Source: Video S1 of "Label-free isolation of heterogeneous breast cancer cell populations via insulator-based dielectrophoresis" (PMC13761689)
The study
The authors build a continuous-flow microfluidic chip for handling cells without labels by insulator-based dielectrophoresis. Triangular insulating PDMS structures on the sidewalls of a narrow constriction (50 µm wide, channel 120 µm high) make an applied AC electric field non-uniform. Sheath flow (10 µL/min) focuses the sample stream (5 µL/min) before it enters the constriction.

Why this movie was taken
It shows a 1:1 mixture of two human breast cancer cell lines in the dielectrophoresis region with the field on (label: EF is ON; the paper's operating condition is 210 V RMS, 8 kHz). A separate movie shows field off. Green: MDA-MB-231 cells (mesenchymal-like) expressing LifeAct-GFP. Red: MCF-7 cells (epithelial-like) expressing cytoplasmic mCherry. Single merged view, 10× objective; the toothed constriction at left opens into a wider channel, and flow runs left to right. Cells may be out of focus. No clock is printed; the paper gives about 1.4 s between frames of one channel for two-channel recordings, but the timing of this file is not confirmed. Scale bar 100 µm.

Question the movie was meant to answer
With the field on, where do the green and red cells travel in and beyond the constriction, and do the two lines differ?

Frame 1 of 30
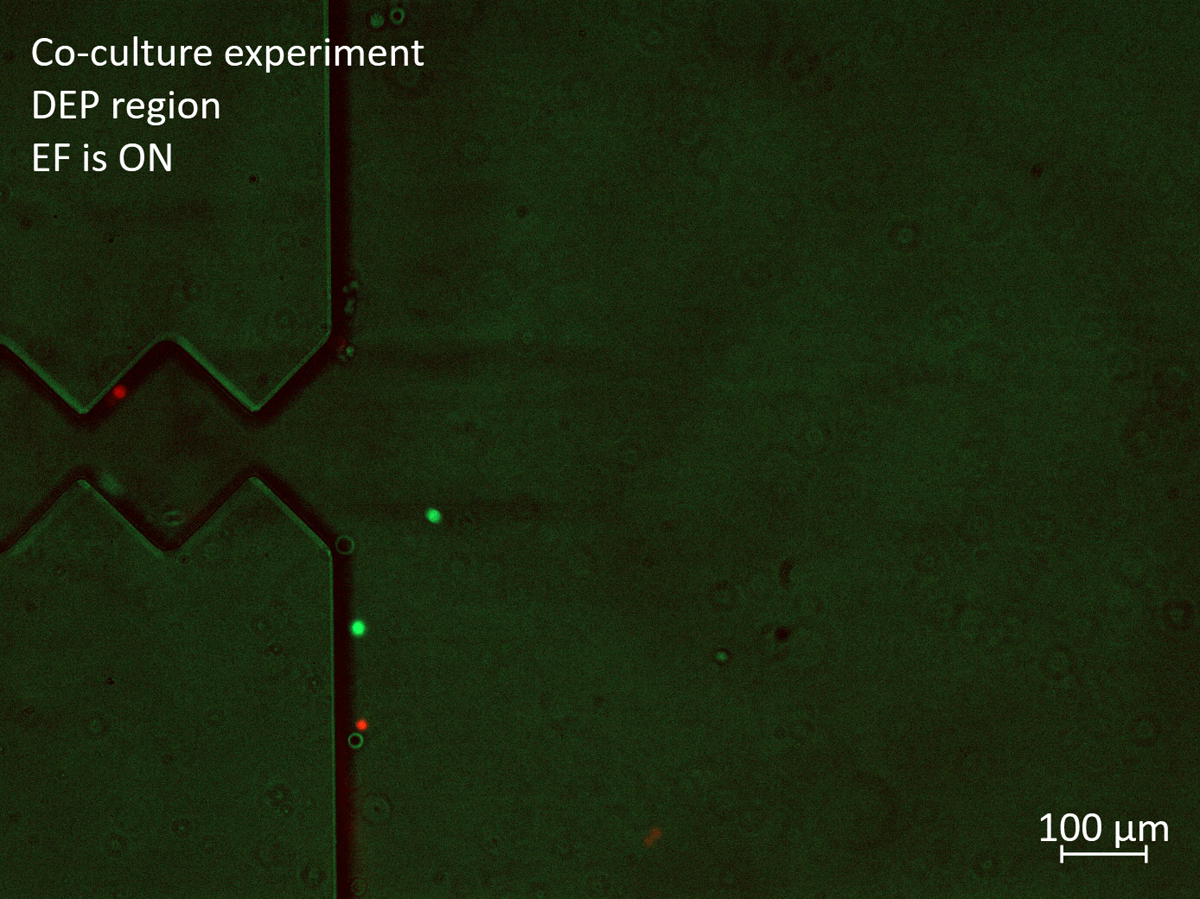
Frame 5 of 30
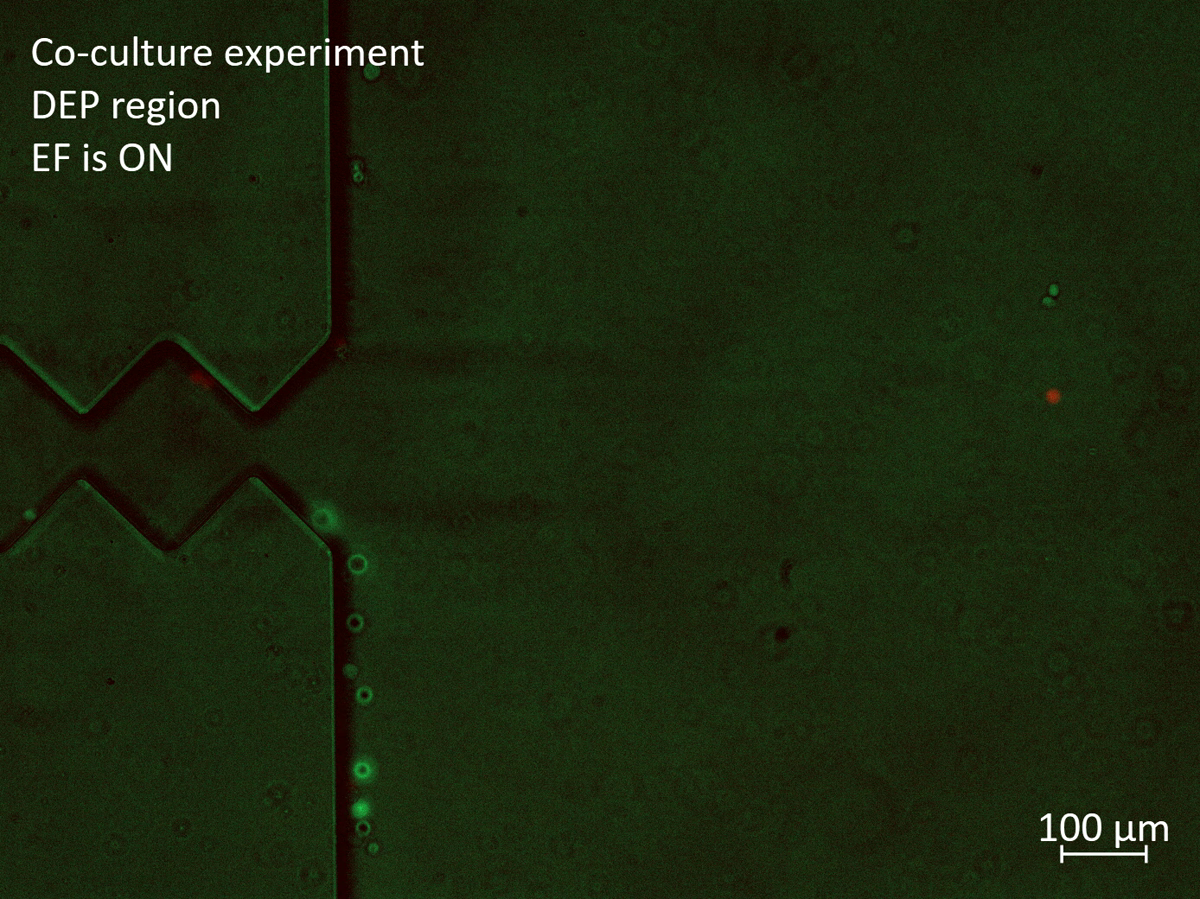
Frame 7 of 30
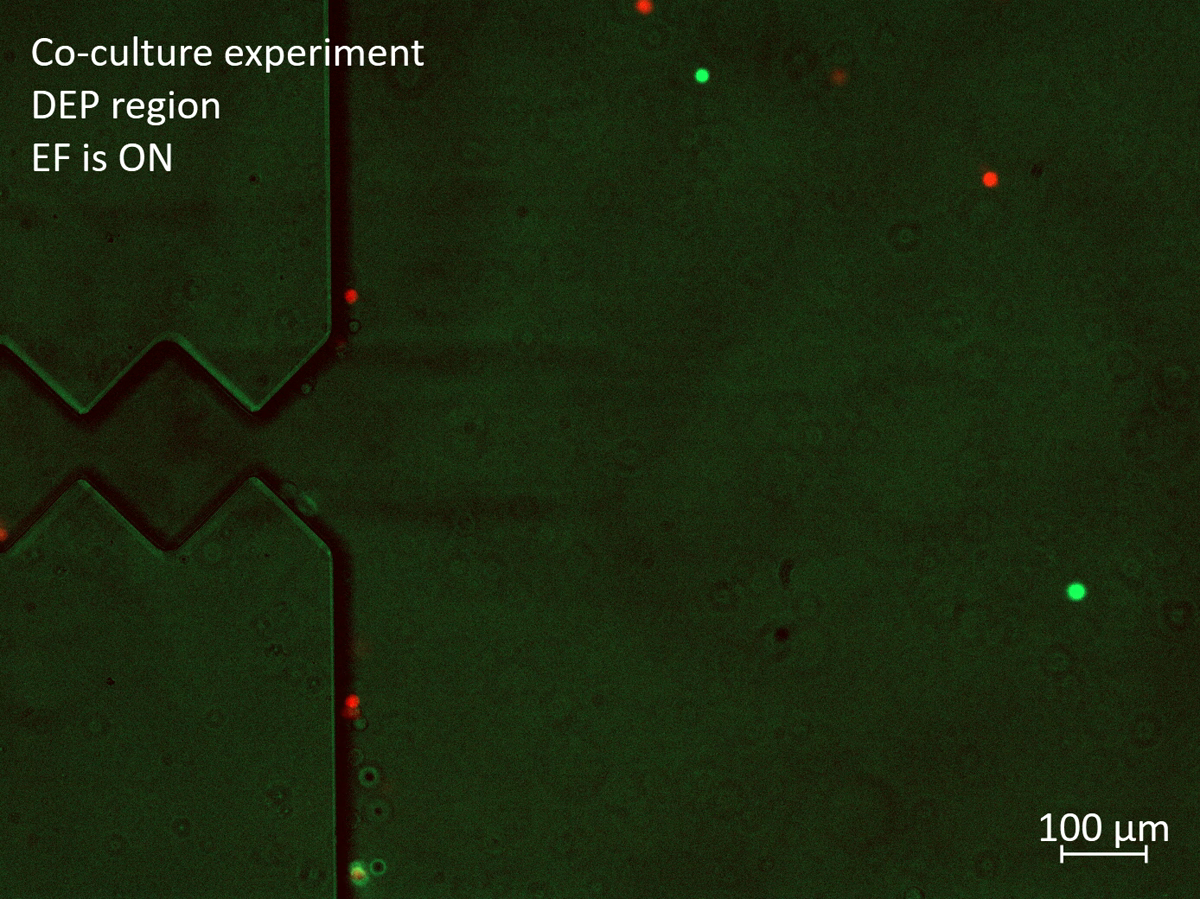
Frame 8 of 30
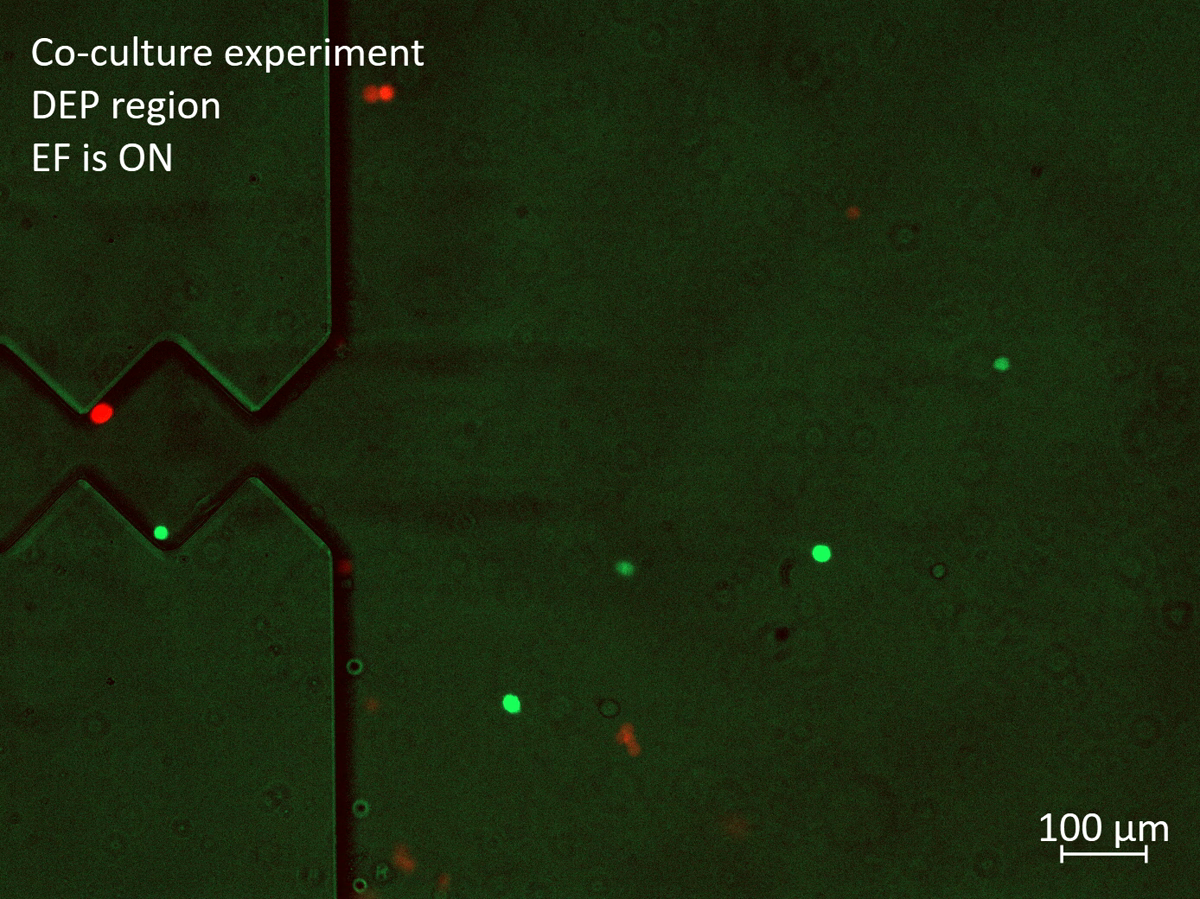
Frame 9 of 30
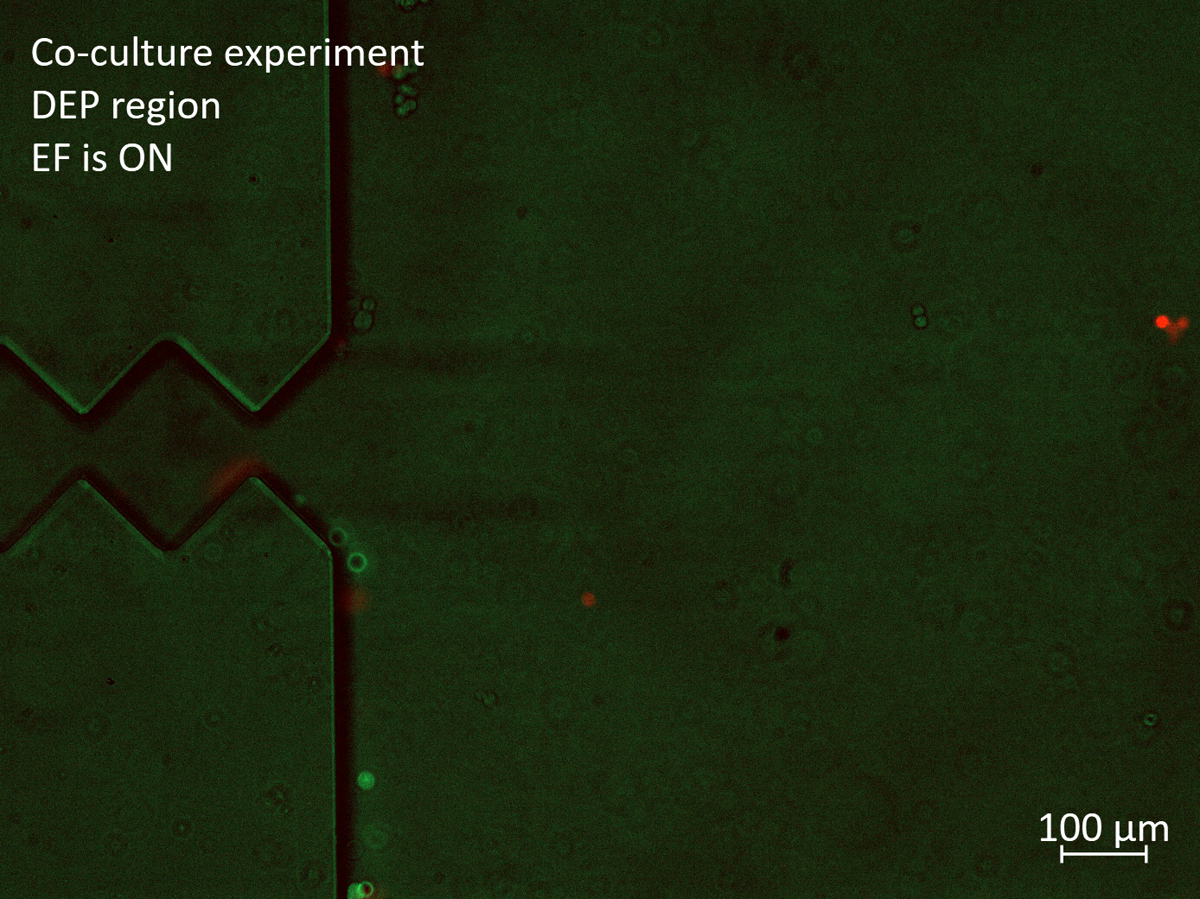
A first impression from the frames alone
Both breast cancer lines take a wall-following path through the constriction and round the outlet when the field is on. Seen in frames: labelled cells of both lines repeatedly touch tooth slopes and tips, sit in recesses, round the 90-degree outlet corner and continue along the end wall (frames 3, 10, 19, 20, 25, 27, 30). My detections gave about 69% of MCF-7 and 76% of MDA-MB-231 on walls, against none in the matched field-off movie. Inference: attraction to strong field at the tips puts cells on wall streamlines, and drag carries them on. The sign is not obvious at 8 kHz, because in other work intact cells can be repelled at low frequency in conductive medium. Electrically driven vortices at the insulating corners remain an alternative.

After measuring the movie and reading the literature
Electric field sends cancer cells along channel walls
With the alternating field on, most detections of two breast cancer cell lines lie along the toothed channel walls and the end wall past the exit, whereas field-off cells stay in the central stream; the paper already shows this and the chip was built for it.

Three tests the claim would ideally have cannot be run on these movies: switching the field within one recording, a frequency or conductivity sweep, and beads. The force is therefore inferred. What is seen is clear.

With the field on, red and green cells sit on tooth slopes, in recesses and at tips, and line up along the end wall beyond the exit corner (stacked image). Of 374 detections, 235 lie within about 53 µm of a wall (80/145 red, 155/229 green), against 9% expected from area. Field off, 1 of 352 does, and it is a mid-channel streak. These are snapshots of different cells, so the continuous path is inferred. They are also occupancies: slow wall cells are over-counted, a bias the authors correct for at the outlets. And 139 of 374 are not near a wall.

A fairer test is whether the central stream empties. Within the field-off band, red falls from 65 to 1 and green from 189 to 10. Wall cells do not persist in place between frames more than chance, so sticking is not general.

The second pair, with blood cells added, agrees: 92 of 273 red and green detections on a wall with the field on, 1 of 745 without. Here the effect is weaker: 181 are off the wall, and 27 of 61 midfield green detections remain in the old band. Blue blood cells act as an internal control: 286 of 322 stay in their field-off band and 1 of 421 falls in the wall band, at a mid-channel position. The contrast holds at matched apparent area, an imperfect size match. A vortex carrying everything should have moved them too. The two lines do not differ consistently; the ranking reverses between experiments.

The paper gives 2 mS/m buffer and calculates attraction to strong field for both lines at 8 kHz, so the first reader's worry about conductive medium does not apply. Simulated field maxima at tips and streamlines spreading beside the end wall fit the path.

This is the chip's working principle. The paper states attraction to tips and deflection to sidewall streamlines for both lines, and Fig. S4d shows a streak tracing tip, slope and corner. The nearest outside result, PMC8581963, reports electroosmotic vortices at similar tips and conductivity for small beads. They fade with frequency; I rate them a minor contributor at most, untested. Only the occupancy counts are left as new.

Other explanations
(1) AC electroosmotic vortices at the PDMS tips: about 7% as main cause, perhaps 25% as a minor contributor. For: PMC8581963 saw them at triangular PDMS constrictions in 1.7 mS/m, with the switch to pDEP near 20 kHz for 0.5 µm and 10 kHz for 1 µm beads, so 8 kHz is on the vortex side for small beads; it warns they can be mistaken for DEP. Against: velocity falls with frequency, larger beads switch to DEP at lower frequency, through-flow is tens of mm/s, and PBMCs are not carried to walls (1/421). No tracer test exists here.
(2) Changed flow or focusing between recordings: about 1%. Two pairs agree and PBMCs keep their band. An off-centre stream (median 176-193 µm below centre in S2) may explain the lower-wall bias; untested.
(3) Size alone (force scales with radius cubed) explains the cancer v PBMC contrast: weakened. At matched apparent area PBMCs still avoid walls: 12-60 px green 11/48 v blue 0/260; 60-120 px red 3/10, green 10/38 v blue 0/93; 120-240 px red 7/11, green 9/33 v blue 1/59. Apparent area depends on brightness and focus, so this is not a true size match. It would not remove DEP.
(4) Negative DEP into low-field recesses: about 1%. Cells are also at tips and slopes (frames 17, 26).
(5) Residence-time artefact: inflates wall percentages but cannot empty the central stream.

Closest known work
PMC13761689 (source, opened) is nearest: same observation, same explanation, and Fig. S4d shows the path. Left over: only the wall-occupancy counts in the DEP region.
PMC8581963 (opened, passages): triangular PDMS constrictions, 1.7 mS/m; beads gather at tips by pDEP above 10-20 kHz, vortices below. Same type of geometry and similar conductivity; sub-micron to 1 µm beads, not cells in a sorting flow.
PMC7230867 (opened, passages): simulated DC insulator DEP separation of breast cancer cells from PBMCs at wall constrictions; same aim, numerical, and relies on PBMCs being repelled.
PMC10135750 (abstract opening only, not opened): pDEP particles to two side outlets, nDEP to the middle; electrode device.

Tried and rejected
Line difference: green exceeds red on walls in S1 (118/155 v 73/134, blobs above 60 px, p=0.0001) but red exceeds green in S5 (55/117 v 25/103, p=0.0007); no consistent difference, and detections are not independent. Repeated or spliced frames: none in the four movies, frame differences even. General trapping: no excess persistence. Faint-object artefact: effect survives higher thresholds in S1 and S5, though in S5 small green blobs contribute. A static red spot at the upper outlet corner is in the S1 median image and was removed; a similar spot appears in S2.

